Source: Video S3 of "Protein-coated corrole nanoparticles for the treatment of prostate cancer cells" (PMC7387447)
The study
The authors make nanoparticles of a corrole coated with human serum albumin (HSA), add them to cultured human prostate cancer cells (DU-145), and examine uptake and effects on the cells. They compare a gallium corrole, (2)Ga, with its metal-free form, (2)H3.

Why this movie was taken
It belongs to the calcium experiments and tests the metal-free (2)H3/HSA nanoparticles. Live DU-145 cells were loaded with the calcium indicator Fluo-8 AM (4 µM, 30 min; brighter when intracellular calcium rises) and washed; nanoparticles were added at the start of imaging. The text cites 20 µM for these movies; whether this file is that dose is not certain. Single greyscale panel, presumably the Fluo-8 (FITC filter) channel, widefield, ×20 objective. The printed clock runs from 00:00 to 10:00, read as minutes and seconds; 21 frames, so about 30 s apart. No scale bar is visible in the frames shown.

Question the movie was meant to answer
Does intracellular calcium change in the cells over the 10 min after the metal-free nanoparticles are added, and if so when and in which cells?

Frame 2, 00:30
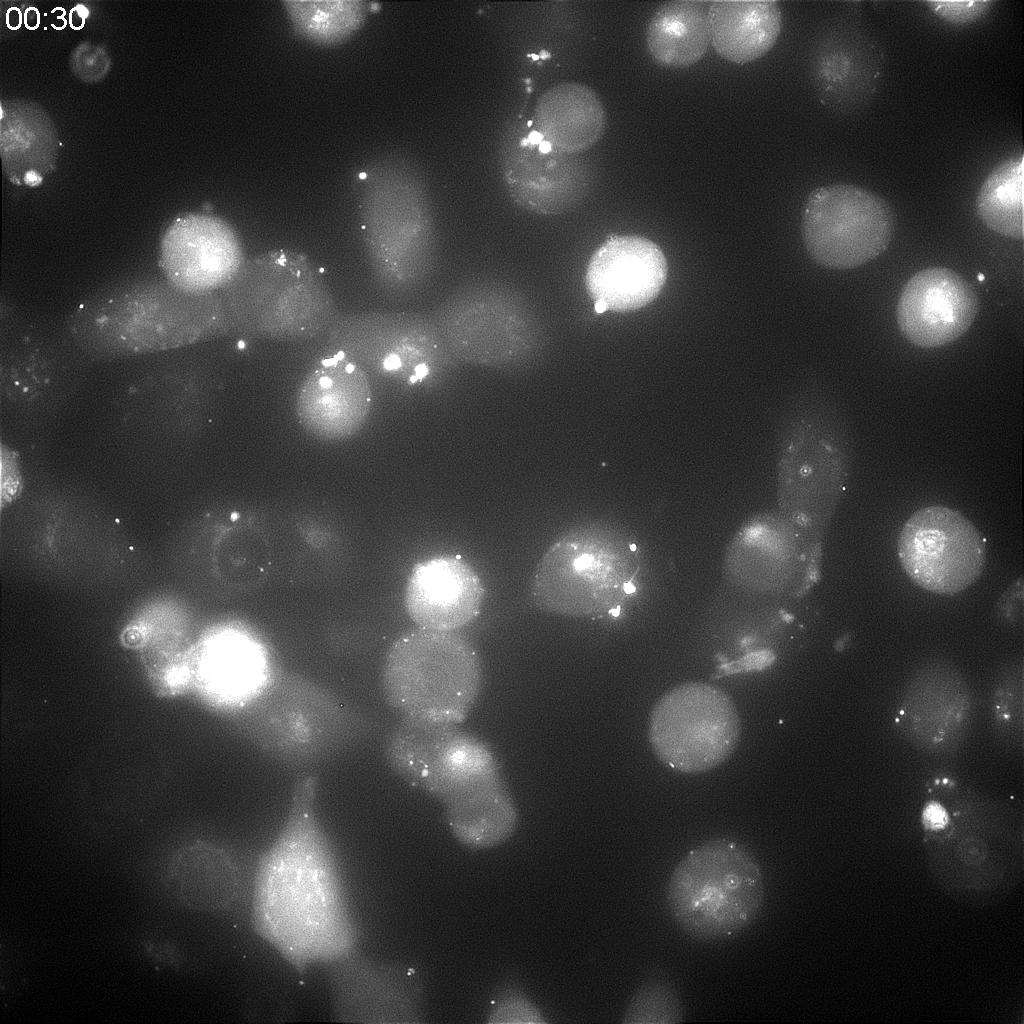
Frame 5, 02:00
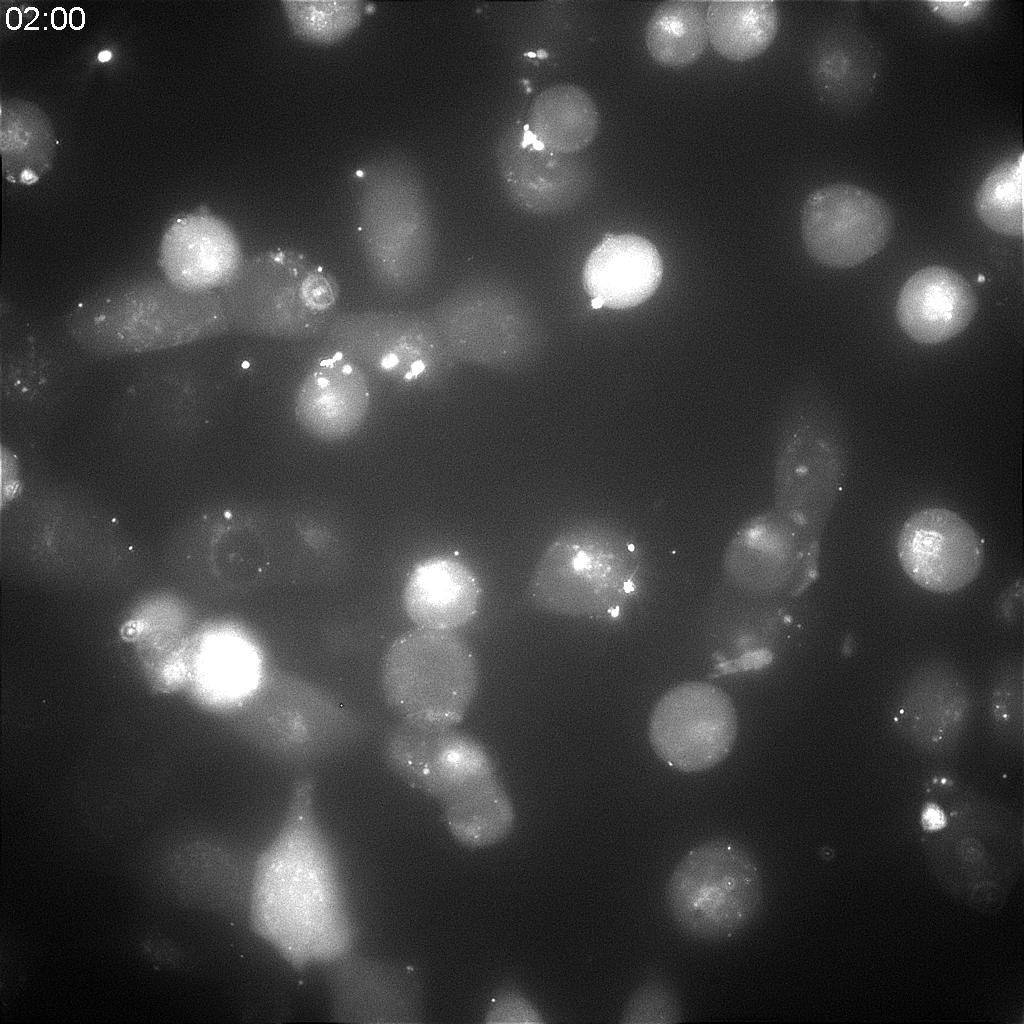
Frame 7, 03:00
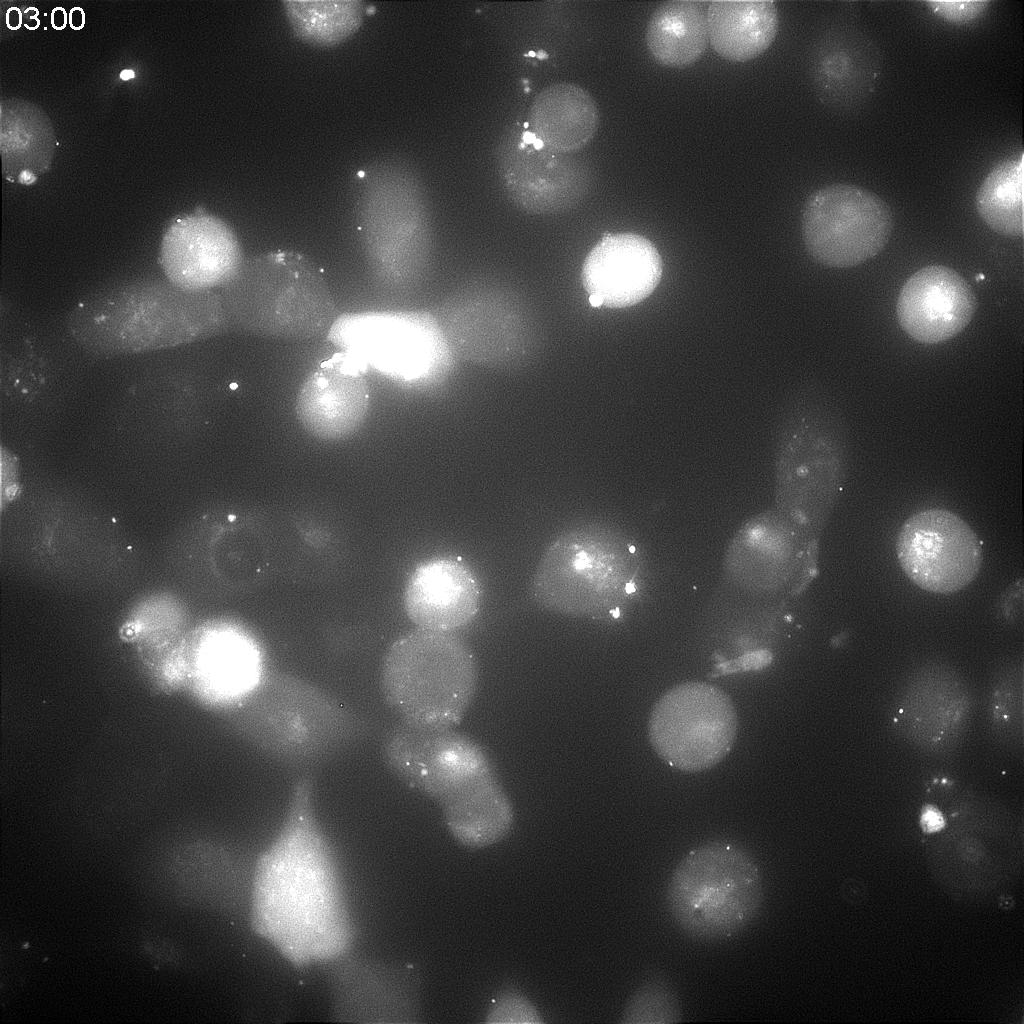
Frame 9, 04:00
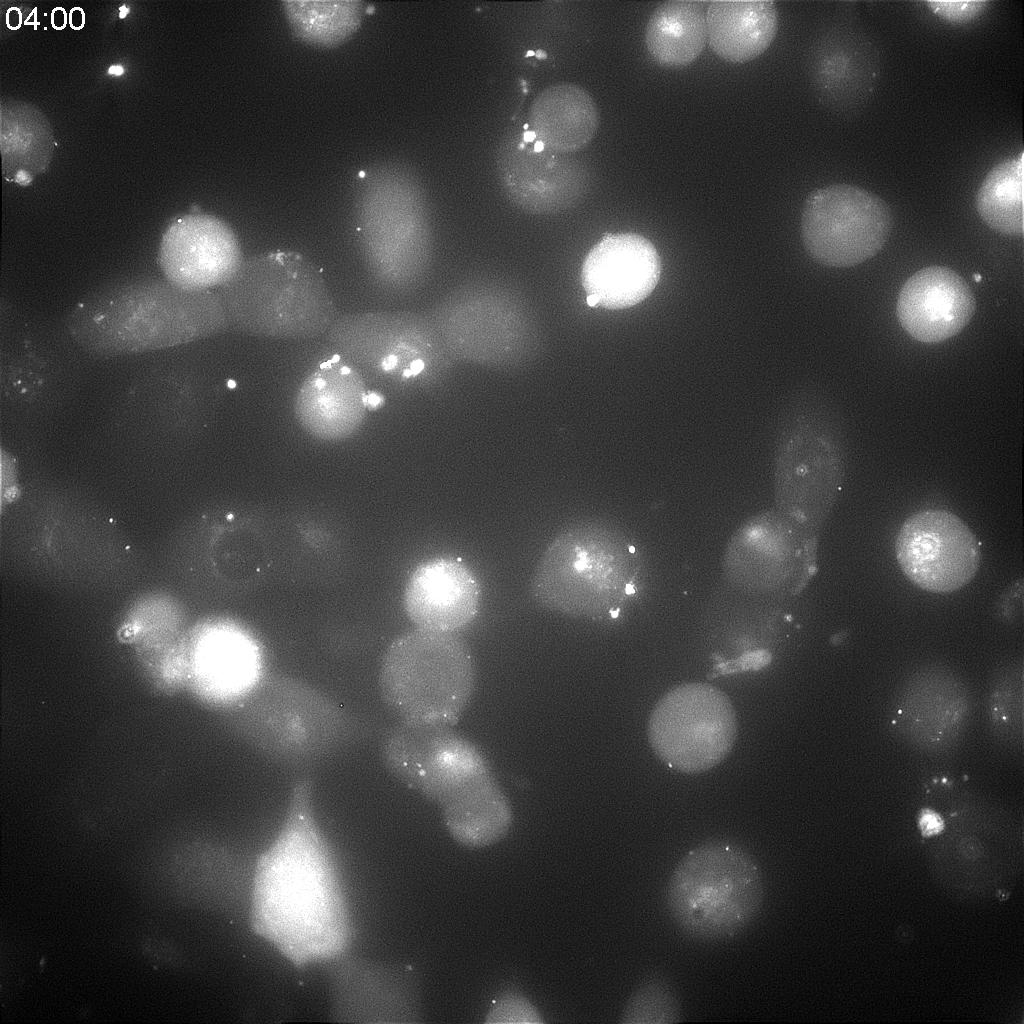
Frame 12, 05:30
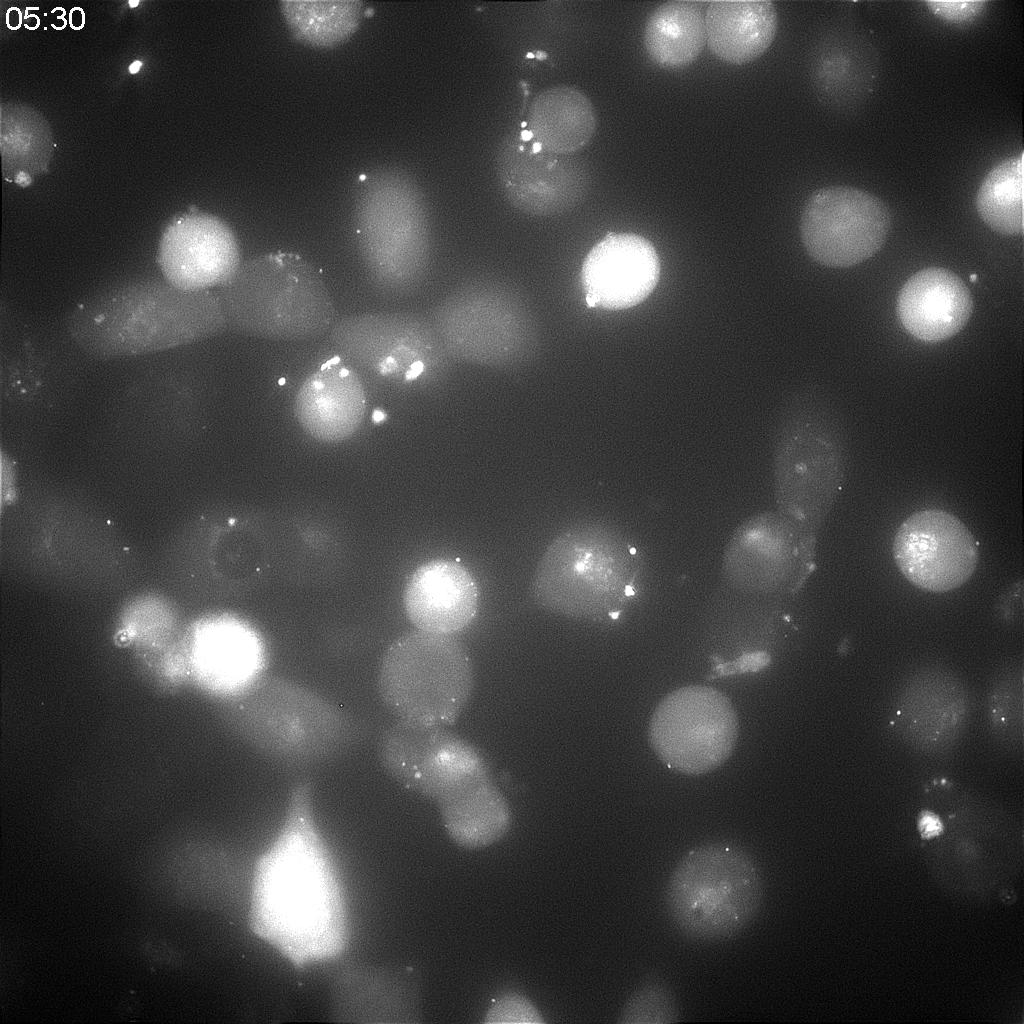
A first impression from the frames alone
One whole-cell calcium flare, cleared within a minute, as a drifting body reaches the cell. Seen: the ringed body reaches the flat cell's edge at 02:30. At 03:00 the cell is saturated across its whole outline, and at 03:30 it is dim again with its outline and diffuse dye kept. Touching cells do not follow. Known: brief channel opening, store release or a small resealed membrane tear can each give such a transient. Inference: touch by a particle, fragment or aggregate may have triggered it. Against this, the body later lingers on the rounded neighbour with no response, so a trigger would also need a receptive cell or a particular kind of contact. This is a single coincidence, and indicator loading or spontaneous activity could also give a flare.

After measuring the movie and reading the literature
One cancer cell's brief calcium flash, cause unproven
In a film the authors read as showing no calcium change, one prostate cancer cell lights up fully in a single picture and is dim again 30 seconds later just as a drifting body passes it, but most such passages do nothing and the pictures are too far apart to say whether the body caused it.

What cannot be settled comes first: with 30 s between frames, one focal plane and a clipped scale, this movie cannot show whether the body touched the cell, or whether contact came before the rise.

What is seen is solid. One flat DU-145 cell in the 20 µM metal-free nanoparticle movie lights up across its outline at 03:00 and is dim at 03:30: 123, 255, 120 in frames 6, 7 and 8. The rest of the field does not brighten (median ratio 1.002) and the frames are registered. Touching cells gain about what empty background gains at equal distance; only the rounded neighbour, with the body beside it, is a little higher. I read it as a calcium transient in one cell, an inference from dye brightness.

The claim that the drifting body caused it rests on one event. The body overlaps the cell's tip at 02:30 and is at the rounded neighbour in the next frames, so the coincidence is genuine. It is a broad ring at frames 4-6 and compact from frame 9, so probably out of focus at 02:30. Of three cells it clearly overlapped, one flared; a similar body in Video 1 crossed two cells without effect. An automated count that recovers the known flare gives 1 response in 47 overlaps here and 0 in 58 in the 2 µM metal-free, HSA and Video 1 movies. These overlaps are not independent and include some moving or flashing cells.

On rechecking, part of my own case weakened. I had taken three weaker rises as contact-free. Two are not: the cell at y598 x440 has a faint bump at its edge in the very frame in which it brightens, and the cell at y818 x474 has a faint body beside it, brightest one frame earlier. These may be drifting bodies or blebs. Only the flat cell's own second rise, shared with its right neighbour at frames 16-17 (+21 and +17 counts), has no body near it.

I therefore favour a spontaneous or unseen cause only slightly (about 47%) over triggering by the body (about 35%). DU-145 cells do respond to focused ultrasound, and a small resealed wound fits the timing seen in MCF7.

The paper cites this movie for a lack of calcium change, yet Fig S3C prints the 03:00 frame with the flare visible and plots no (2)H3 trace. One cell does not overturn that population statement. A single event of a familiar kind: low interest.

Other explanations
1. Flare triggered by the body (touch, channel opening, or released contents): about 35%. For: timing and place; two weaker rises also have a bump or body at the edge; DU-145 are mechanically excitable by ultrasound. Against: probable defocus at 02:30; 4 of 5 followed body-cell overlaps gave nothing; order of contact and flare unresolved at 30 s.
2. Small membrane wound that reseals: about 8%. For: MCF7 laser wounds close in about 5-7 s with a decay time of about 45 s. Against: dye retained, immediate return to baseline; saturation hides the site.
3. Delayed nanoparticle effect on this cell: about 7%. For: 20 µM particles present, and no flare in the 2 µM or HSA movie (one field each). Against: the authors report almost no uptake of (2)H3; (2)Ga rises are sustained and widespread.
4. Imaging artefact: under 3%. The rest of the field is unchanged apart from radial glow and the bright shape is the cell outline.

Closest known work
Nearest opened: PMC5545605 (passages): focused ultrasound raises calcium in invasive lines including DU-145. Same: cell line, calcium dye, mechanical excitability. Differs: deliberate stimulus, spreading wave; here one cell, no clear spread, no proven stimulus. 
PMC7895973 (opened, passages): laser-wound transients in MCF7, closure 5.5-6.8 s, decay time about 45 s. Same: brief reversing transient in a carcinoma cell. Differs: known wound, fast imaging. 
PMC8058710 (abstract opening only): cavitation bubbles and single-cell calcium in HEK293T. 
PMC7774774, PMC9364045 (abstract openings only): spontaneous calcium activity in GH3 pituitary cells and an astrocyte line; the latter also respond to nearby cell death. 
PMC7387447 (source, passages): prints the frame without discussing it. 
Left as new: only a single coincidence between a passing body and a one-cell flare in DU-145. I found no paper on that, in a limited search.

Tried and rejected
Illumination flash, drift, splice: rejected. Glow test: first version mixed in particle surroundings, redone on the main footprint. First overlap count (0 responses above 40 counts in 87 overlaps) missed the known flare, so it is discarded; the second recovers it: 1 of 47 in this movie, 0 of 16 in S2, 0 of 14 in HSA, 0 of 28 in Video 1. My earlier statement that the rises at frames 15 and 17 were contact-free is withdrawn for two of the three. Moving-cell hits at y600-720 x130-260 set aside as displacement. The light-stimulated (2)Ga movie and Video 2 are dominated by sustained rises and do not test rarity. Not run: rate of flares in cells with against without a nearby body (one large flare cannot decide it). Cannot be run here: order of contact and rise, focus height, membrane leak, calcium source.

